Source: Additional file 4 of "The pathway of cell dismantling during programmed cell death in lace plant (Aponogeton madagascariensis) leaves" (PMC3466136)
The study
Lace plant leaves make holes between their veins by developmental programmed cell death. The authors use live imaging and stains on young "window stage" leaves to follow what happens inside the dying cells.

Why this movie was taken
It follows mitochondria in leaf cells stained with MitoTracker Red CMXRos (red), a dye that labels mitochondria with an intact membrane potential. By the paper's general protocol, pieces of wild-type leaf were stained for 60 min, rinsed, mounted in water and viewed by confocal microscopy. What the green signal reports is not stated, nor is the cells' stage of death. There is a single panel, with no printed clock or scale bar. Playback is about 10 times real speed; total real duration is not given.

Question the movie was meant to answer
Where in the cells is the mitochondrial stain found, and how does the stained material behave over time?

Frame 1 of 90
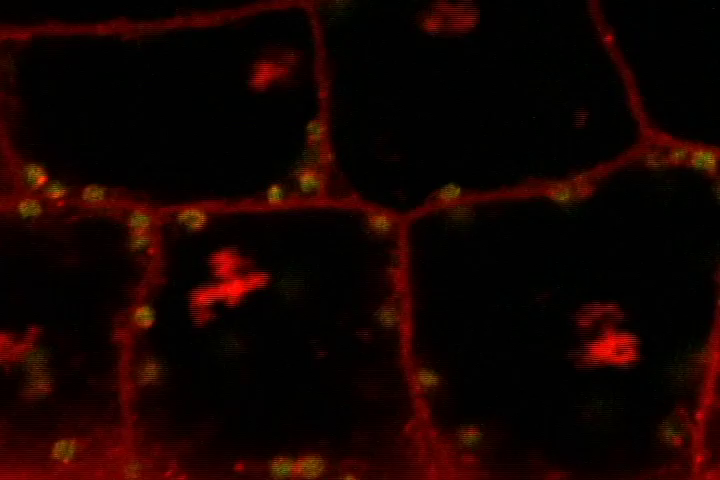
These are young lace plant leaf cells, each built around a large central vacuole that presses the living cytoplasm into a thin layer against the wall. In healthy cells of these leaves, stained mitochondria lie singly and stream through the cytosol, whereas in dying cells they gather into aggregates (PMC3118178). During hole formation the vacuole takes up and degrades cell contents before it ruptures, so the movie asks where mitochondria lie and whether they still move.

The cells still hold their shape, with dark, clear interiors and organelles along their edges. The round bodies carrying the unassigned second signal are probably chloroplasts seen by their chlorophyll, spread singly or in small groups against the walls. MitoTracker is unevenly distributed. It is faint along the cell borders, where some of it need not be mitochondria, because this dye also binds lace plant cell walls (PMC3118178). A few small puncta there could be single mitochondria. It is strongest in irregular, lobed clumps, about one in each of several cells, lying away from the walls within the apparent vacuole space.

Those clumps are probably aggregated mitochondria, either inside the vacuole or held in cytoplasm crossing it; mitochondria packed around a nucleus, or dye bound to other material, remain possible. CMXRos can stay bound after membrane potential falls, so brightness alone doesn't show they are still energised. Motion will help separate free drift from tethering or streaming.

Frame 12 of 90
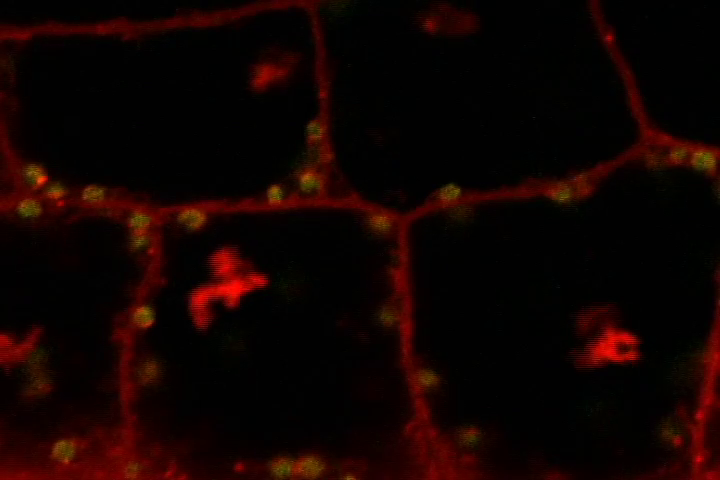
The stained clumps stay in place and change shape only a little, so nothing here looks like mitochondria being streamed along actin. The scans are mixed line by line as one fades into the next, so these are small differences between moments rather than a continuous bending. In the lower middle cell, the arm that already hung from the clump reaches slightly lower while the rest stays put. In the right-hand cell, the bright part of the clump forms a ring around a dark centre that begins to open toward the side wall, while a dim curved lobe above it fades. That gap is smaller than a chloroplast, so it is unlikely to be a nucleus; it may be a fold or an enclosed vesicle. Tilting through the focal plane could produce these changes.

The clump at the edge of the upper right cell loses about two fifths of its signal where it lies, probably as it leaves the focal plane, since nothing shows it breaking up.

The presumed chloroplasts and the brighter puncta along the walls keep their positions, so there is no obvious streaming at the periphery. The cells keep their outlines, with no sign of collapse.

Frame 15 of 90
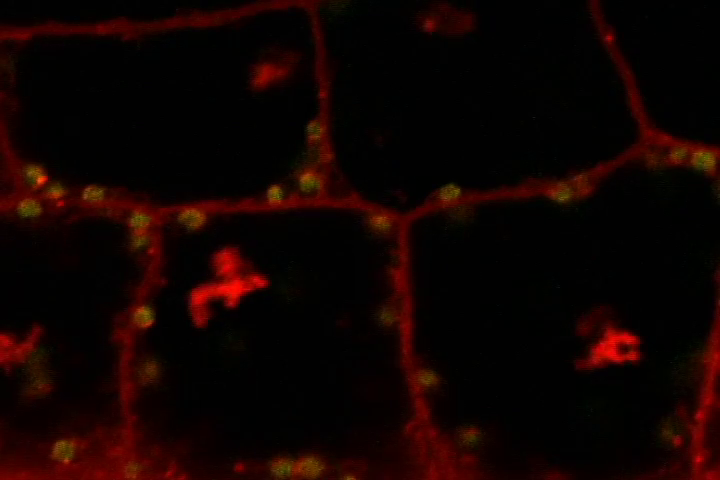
The stained clumps don't visibly move here, but one scan is probably being held while the previous one fades, so the stillness says nothing about whether the mitochondria are tethered, drifting or still carried along actin.

The clearer view does show how the material is arranged. In the lower middle cell, the clump ends in a hooked arm, and the clump in the cell to its left carries a curved arm. In the right-hand cell, the dark centre opens toward the side wall through a gap in the stained rim, with a short tail on the opposite side and a dim lobe above. An open rim fits a fold or loop of joined mitochondria a little better than a sealed vesicle, though the rim may simply leave the focal plane there. The sharper edges come from the fading overlap, not from mitochondria packing together.

The presumed chloroplasts and the puncta along the walls hold position, and the cells keep their outlines. Nothing here shows whether the clumps lie inside the vacuole or in cytoplasm crossing it.

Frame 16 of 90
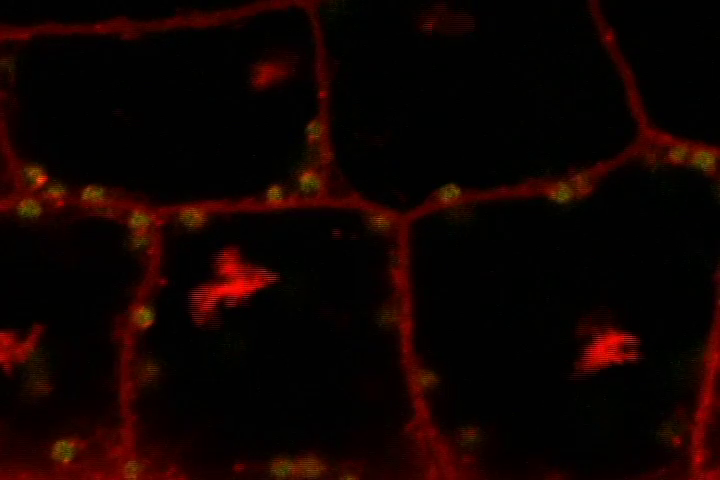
The stained clumps are moving again, each shifting or flexing about the same place, which fits loosely joined material that is tethered or jostled by surrounding fluid better than mitochondria being hauled along actin. In the lower middle cell, the clump reaches slightly further on the side away from the hooked lobe, and the hook itself blurs into two overlapping positions. In the right-hand cell, the dark centre is partly obscured. Because the video lines here mix two moments, the movement is probably real but the new shapes are not reliable, and the dark centre need not have closed.

A faint speck appears in the vacuole space near the upper wall of the lower middle cell, probably a small particle entering focus. The walls and presumed chloroplasts stay put, so the clumps are moving relative to the cell rather than with a drifting leaf.

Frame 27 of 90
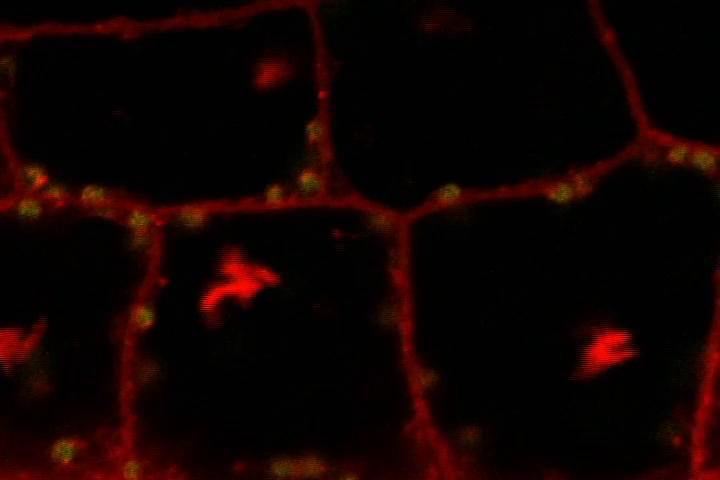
The stained clumps settle into the shapes and places they took with the last step, and the right-hand one now lies slightly further from its side wall, by about a fifth of its length. They behave as flexible, loosely joined material, probably aggregated mitochondria stirred by fluid or held by a tether. In the lower middle cell, the hooked lobe has become a slim curved arm, while the opposite side shows a narrow cleft between lobes. Different parts moved differently, which a rigid body drifting as a whole would not do, although tilting through focus could contribute. In the right-hand cell, the dim lobe above the ring is almost gone. The dark centre appears as a notch toward the side wall, but two scans still overlap there, so this doesn't yet separate a fold from an enclosed vesicle.

The clump at the edge of the upper right cell is now very faint. It has dimmed without moving off, which suggests loss of focus rather than transport.

The small speck near the upper wall of the lower middle cell brightens as the new scan fades in, so its steadiness doesn't show that it is held there. The cells keep their outlines, giving no sign of peripheral streaming or collapse.

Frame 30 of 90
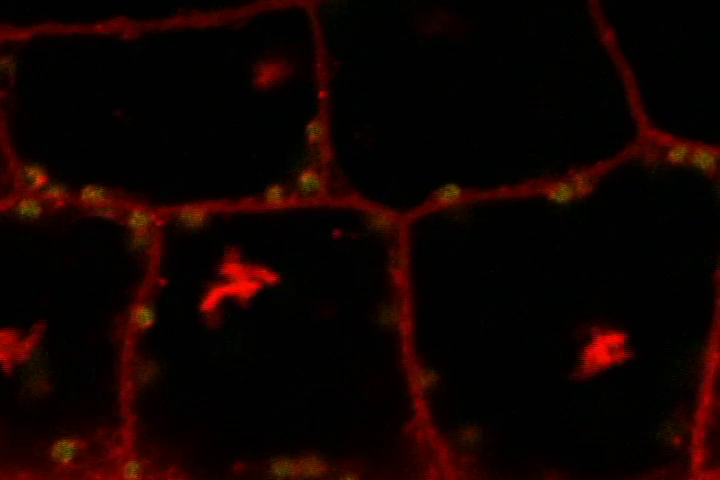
The stained clumps don't visibly move over this very short interval; the overlap with the earlier scan is nearly gone and their arrangement is easier to read. In the right-hand cell, stained material nearly encircles the dark centre again, with a thin tail pointing away from the side wall. The notch seen while two scans overlapped was therefore unreliable, and both a folded loop of mitochondria and a small enclosed vesicle remain possible.

The clump in the lower middle cell shows its slim arm and its cleft sharply, so that rearrangement was not just an effect of mixed scans. The small speck near that cell's upper wall belongs to the same scan, so its staying put doesn't show that it is anchored.

The presumed chloroplasts keep their places, although several are dimmer than at the start, which suggests that the plane of view is drifting slightly in depth. The cell outlines are unchanged, with no visible streaming or collapse.

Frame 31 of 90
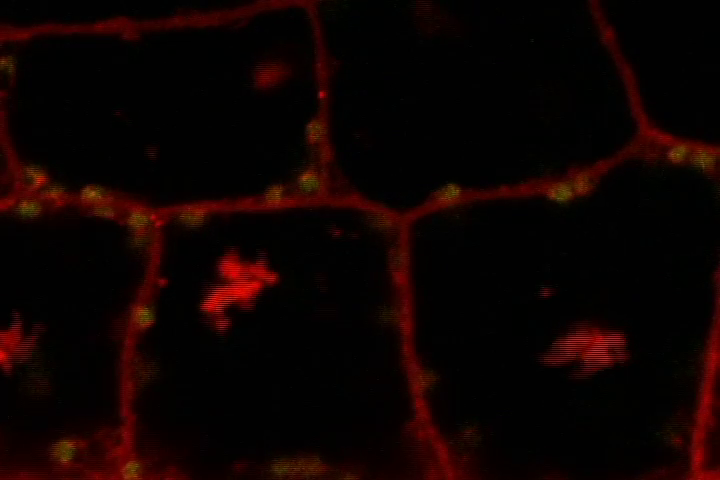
The stained clump in the right-hand cell has shifted or spread toward the middle of the cell, by roughly half its own length. The walls and presumed chloroplasts stay put, so this material is moving inside the cell. Its outline mixes two scans here, so I can't yet say whether the whole clump moved or one lobe swung out, nor whether the dark centre survives. The clump in the lower middle cell also changes, its slim arm and cleft blurring into broader lobes. Such local, uneven movement still fits loosely joined mitochondria, probably jostled by fluid or held on a flexible tether, though slow actin-driven movement isn't excluded.

A faint speck now shows beside the right-hand clump, probably a small particle entering focus; it is not seen breaking off the clump. In the upper left cell, a speck appears both at its earlier place and about two chloroplast widths or more away, so one particle may have jumped while the clump in the same cell stayed put. The speck near the upper wall of the lower middle cell fades and appears doubled, so it too is probably drifting.

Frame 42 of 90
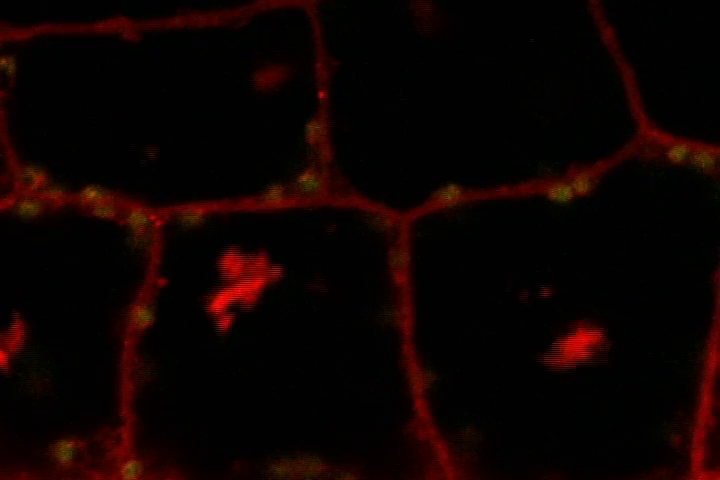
The stained clump in the right-hand cell really has moved: it now sits nearer the middle of the cell, about 0.6 of its own length away, and the signal on the side facing the side wall has faded. This answers the last note's question in favour of the clump shifting largely as a unit rather than one lobe swinging out. Its narrower outline needn't mean that mitochondria are packing together, because the broader shape mixed two positions. The dark centre lingers only as part of the fading earlier position and is hard to make out in the new one, so the clump probably turned or tilted as it moved.

In the lower middle cell the clump rearranges its lobes and shifts only slightly, while the one to its left loses most of its spread arms. Neighbouring clumps therefore move differently while the walls hold still. That fits suspension in vacuolar fluid or a loose tether, though slow cytoskeletal transport remains possible.

Several presumed chloroplasts dim without moving, and the upper left clump also dims in place. The plane of view is probably drifting in depth, so fading need not mean that mitochondria are losing stain. A second faint mark beside the speck near the right-hand clump is too brief to count as another particle.

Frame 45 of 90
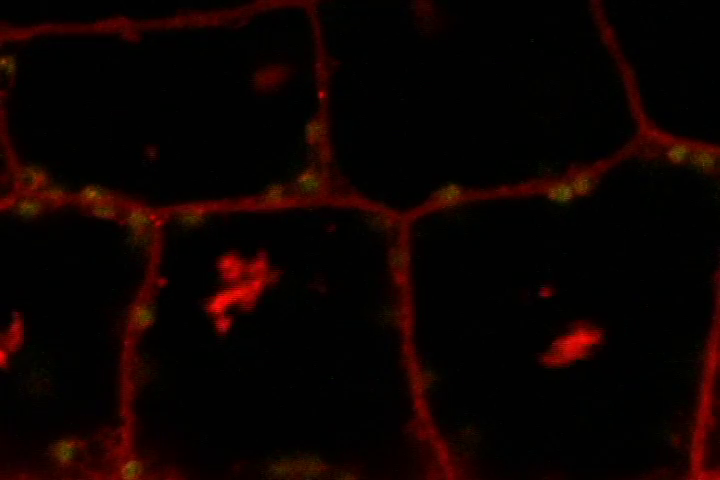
The stained clump in the right-hand cell now appears as a compact, slanted body with no visible dark centre. A loop or fold turned edge-on could look like this, but so could a vesicle that has left the thin focal plane, so the two can't be separated here. The clump itself doesn't visibly move over these frames: its sharper outline comes from the previous scan fading out, not from mitochondria packing together.

The speck beside it is sharp and single. The fainter mark next to it vanishes within the same held scan, so it was probably a picture artefact and shows no movement of the particle relative to the clump.

In the lower middle cell, the clump stays in place, with a notch clear between its upper lobes and a small knob at the end of its arm. In the cell to its left, only a narrow piece of the clump remains in view at the edge of the field. The walls hold still, so neither collapse nor peripheral streaming is visible.

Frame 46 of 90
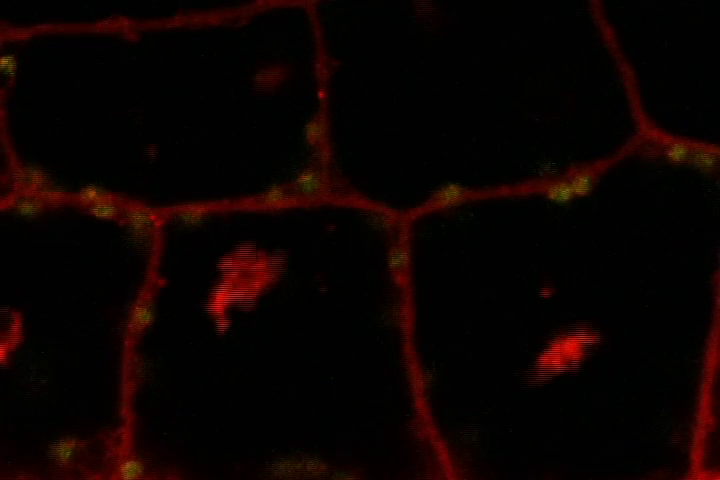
The stained clump in the right-hand cell is moving again, continuing away from the side wall and roughly along its own length, toward the lower middle cell. Its two ends are each caught in only one of two mixed scans while the core is shared, so the longer outline probably reflects a small step, not mitochondria stretching apart. Movement along the long axis could suggest guidance by a cytoplasmic strand, but no strand is visible, and drift on a loose tether or in vacuolar fluid explains it as well.

The speck beside it is dimmer in the same place, which is what a fading trace of the earlier scan would give, so it can't show whether the particle moved with the clump. In the lower middle cell, the notch between the clump's upper lobes fills in and its outline broadens away from the hooked side; the clump to its left now looks loop-like. Both shapes mix two moments, so they show renewed flexing but not a settled arrangement. The walls remain in place.

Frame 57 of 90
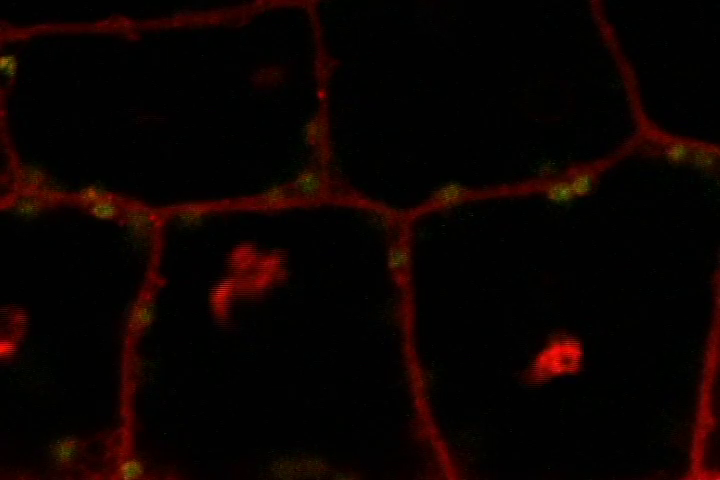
The stained clump in the right-hand cell has turned or tilted as it took its small step away from the side wall: as the new position clears, a dark centre is visible again at the end nearer that wall. The gap was last seen at the same end, so it is probably a lasting part of the clump, such as a loop of joined mitochondria or material around a vesicle, rather than a passing fold. Its absence in the scan between fits either a tilted loop or a vesicle that briefly left the thin focal plane. The clump's turning belongs to the change from one scan to the next; the gradual reopening is that scan fading in, so it gives no speed.

The speck beside this clump fades without visibly joining it, probably having drifted out of focus. In the lower middle cell, the notch between the upper lobes returns and the hook loses its far tip; the clump to its left keeps a loop-like outline. A very faint, large ring becomes discernible in the upper right cell's vacuole space, while that cell's own clump is no longer visible.

The walls remain still and the cells intact, so this is local motion within them, with the driving force unresolved.

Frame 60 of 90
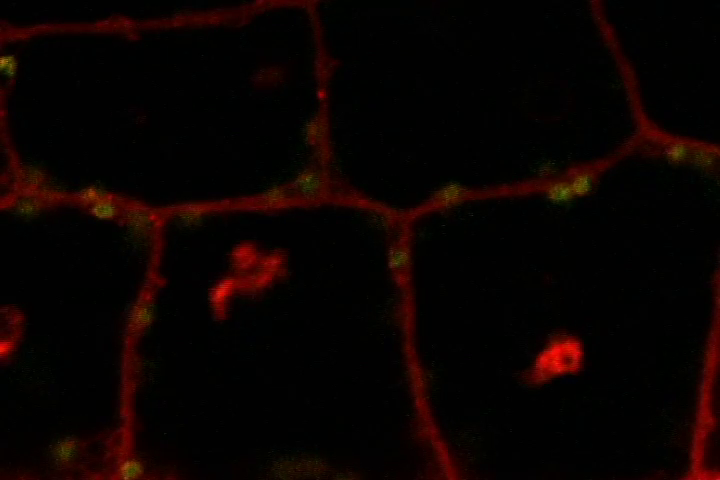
The stained clumps don't visibly move over this interval. As the previous scan fades out they simply become clearer, so the stillness says little about whether they are tethered.

What the clearer view adds is structure. In the right-hand cell, the stained material fully surrounds the dark centre, with a dimmer tail extending away from the side wall. The closed ring is therefore not just two mixed scans. It fits mitochondria gathered around a small vesicle or joined in a loop, and one optical plane can't separate these. In the lower middle cell, the clump resolves into separate upper lobes and a bent arm, as expected of loosely joined parts rather than one solid mass; the arm's shorter tip is the old position fading, not retraction.

The presumed chloroplasts, wall puncta and cell outlines hold steady, with no sign of collapse.

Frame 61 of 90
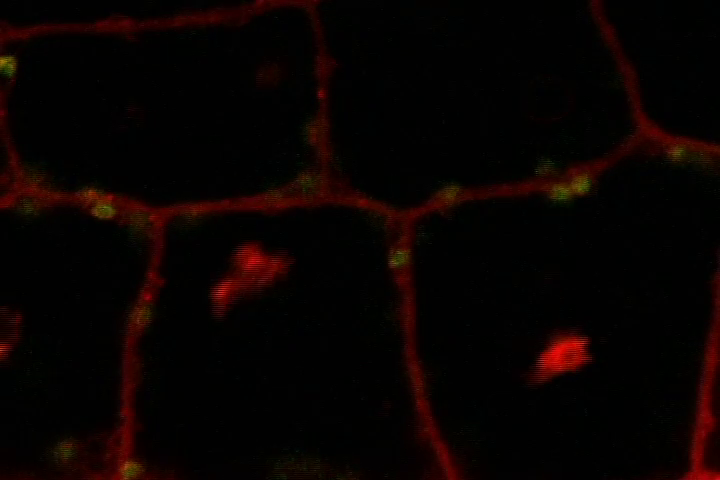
The stained clumps are flexing again after the held scan, and in the right-hand cell the step is now slightly back toward the side wall, opposite to the clump's earlier travel. A small reversal fits clustered mitochondria jostled by fluid or swinging on a loose tether better than steady actin-driven transport, though one step is weak evidence. Its dark centre is partly covered where two scans overlap, so the ring need not have closed. In the lower middle cell, the upper lobes blur together for the same reason, and the clump to its left dims, probably turning or leaving focus.

Along the walls, several puncta fade, including those at the corner where three cells meet and one on the wall between the lower middle and right-hand cells. If these are single mitochondria, they may be making small moves, but the plane of view is also drifting in depth: some presumed chloroplasts dim in place while others grow brighter, including one beside that same wall. No directed streaming is visible, and the cells keep their outlines.

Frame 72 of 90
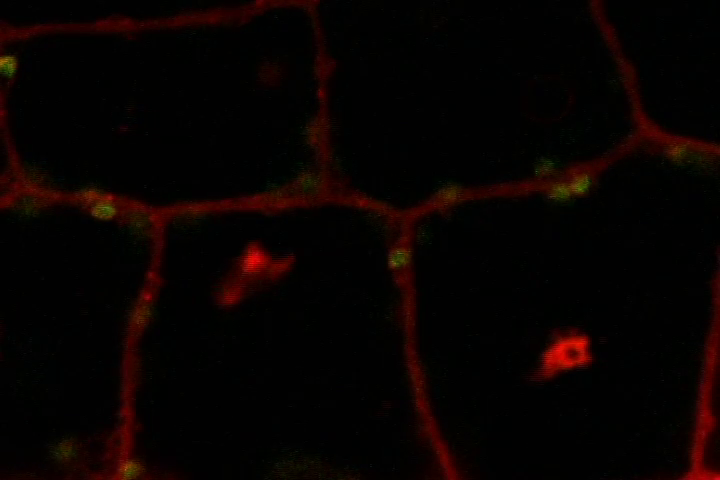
The stained clump in the right-hand cell settles slightly nearer the side wall, and its dark centre comes clear again with the dim tail still pointing away from that wall. The broken rim seen for a while belongs to two overlapping scans, so it doesn't show the clump turning. What matters is that the gap has kept its place in the clump through a step, which strengthens the case for a lasting gap, either a looped aggregate of mitochondria or a vesicle with stained material around it.

In the lower middle cell, the clump's upper lobe brightens and its thin side arm sharpens while the lower lobe dims, probably as parts tilt through focus. The clump to its left disappears within a few frames. It lay at the edge of the field, so it most likely moved out of view or focus; nothing shows it being degraded.

The very faint, large ring in the upper right cell's vacuole space is clearer and has stayed in place. It is almost three chloroplast widths across and could be a membrane-bound vesicle, but its nature is unknown. Presumed chloroplasts hold position while some brighten and others dim, and the cells remain intact.

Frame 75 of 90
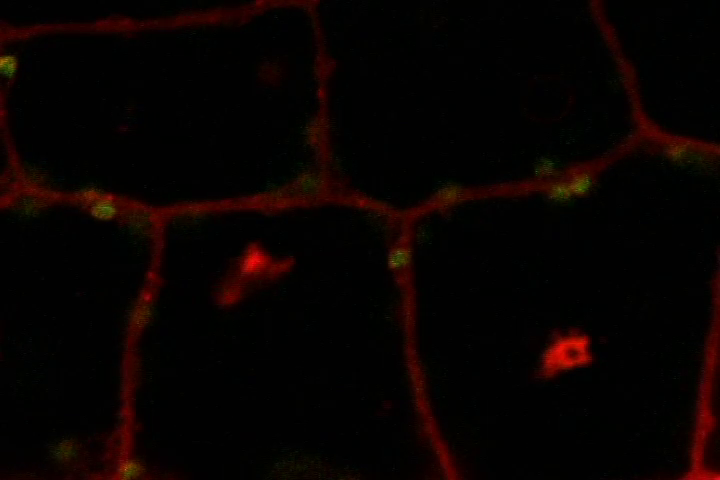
The stained clumps don't visibly move here; the same scan is probably being held while the one before it fades, so the stillness says nothing about tethering or about whether mitochondria have stopped moving.

The clearer view again helps with structure. In the right-hand cell, the stained material still closes around the dark centre, and small knobs now stand out along its upper edge. That uneven rim fits several mitochondria or fragments gathered around a gap better than one smooth stained membrane, although the particles aren't individually resolved. The tip of its dim tail fades with the earlier scan, so only the nearer part of the tail belongs to the clump's present shape. The clump in the lower middle cell keeps its bright upper lobe, side arm and dimmer lower lobe.

Faint specks are discernible beside the right-hand clump and near the lower middle cell's right wall, probably small particles in the focal plane; neither is seen being released. The cells remain intact.

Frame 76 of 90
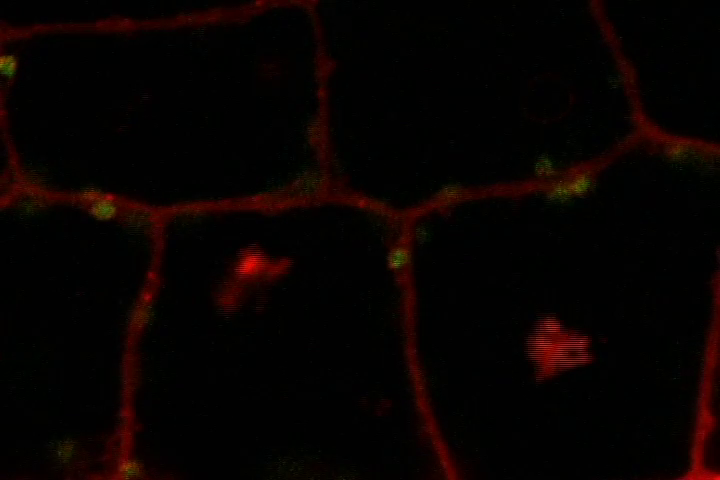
The stained clump in the right-hand cell takes another sizeable step, moving or swinging away from the side wall and toward the cell's upper wall by roughly half its length. Stained material now lies on that far side, while the ring and its dark centre persist as the fading trace of the previous scan. I therefore can't tell whether the gap moved with the clump, and the broader outline needn't mean that mitochondria spread apart. Coming after a small step the other way at frame 61, this jump fits irregular motion on a loose tether or in vacuolar fluid, though intermittent actin-driven pulls remain possible.

The clump in the lower middle cell shifts its lobes only slightly, so the neighbours still move independently. Faint specks in that cell and the upper left one appear doubled, suggesting small particles drifting. The speck beside the right-hand clump also lingers, but probably as a trace of the previous scan.

A short, faintly stained spur now projects from the right-hand cell's upper border into its vacuole space. It could be a fold of cytoplasm or the base of a strand entering focus. Walls and presumed chloroplasts hold position, so the leaf itself isn't moving.

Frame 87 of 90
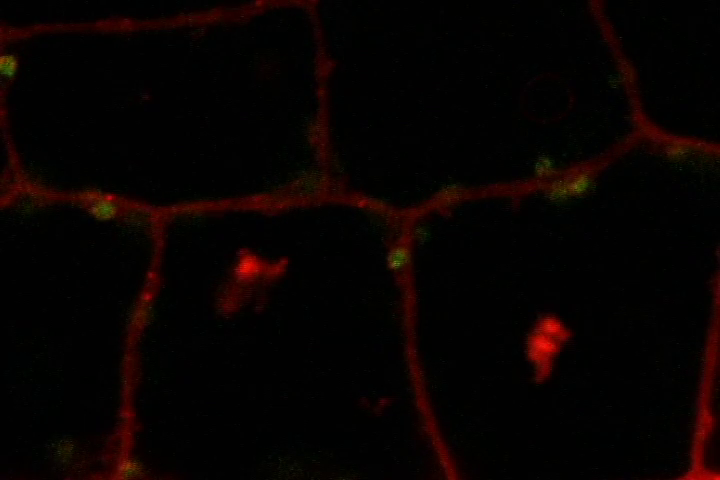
The stained clump in the right-hand cell moved and turned as a whole rather than just swinging out one lobe: the ring on the side-wall side fades completely, leaving a compact, slanted body farther from that wall. A narrow dark cleft now separates its two upper lobes, with a tail below. This could be the earlier gap seen nearly edge-on, as at frame 45, or a new fold. The narrower, brighter shape comes from the mixed scans resolving, so it doesn't show mitochondria packing together or gaining membrane potential.

In the lower middle cell, the clump stays put while its side arm ends in a small upturned tip. Near that cell's right wall, a small group of faint particles is arranged differently from the previous scan, probably jostled in fluid or thin cytoplasm. The speck beside the right-hand clump is gone. The short spur on the right-hand cell's upper border becomes sharper and stays put, so it may be cytoplasm joined to the border, but it doesn't reach the clump in this plane.

The upper left clump has faded almost to nothing where it lay, while the large ring in the upper right cell is clearer in the same place. Both fit a slow change of depth better than transport. The cells remain intact.

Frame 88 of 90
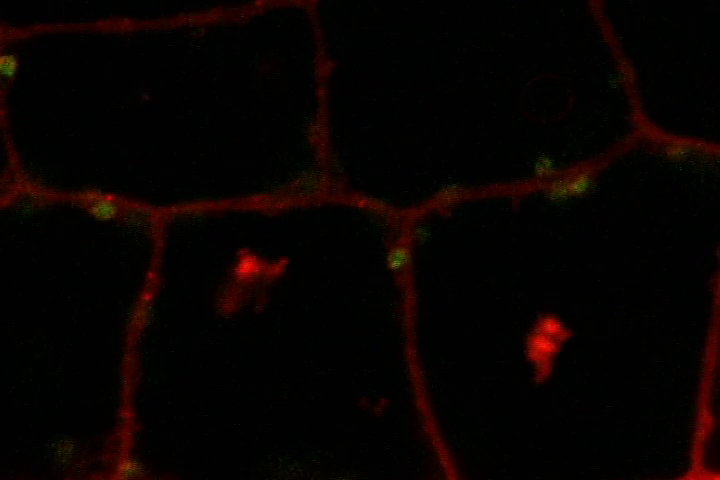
The stained clumps don't visibly move over this single frame, and the same scan is probably still being held, so the stillness doesn't show that the mitochondria have stopped or are tethered. In the right-hand cell, the clump keeps its slanted outline, the narrow dark cleft below its top lobe and the tail beneath. Because this is probably not a fresh look, the cleft's persistence can't decide between the earlier gap seen nearly edge-on and a new fold.

The clump in the lower middle cell keeps its bright upper lobe, upturned side arm and dimmer lower lobes. The faint particles near that cell's right wall differ only by flicker. The presumed chloroplasts, the wall puncta and the large faint ring in the upper right cell all stay in place, and the cells show no collapse. Whether the clumps lie inside the vacuole or in cytoplasm crossing it remains unresolved.

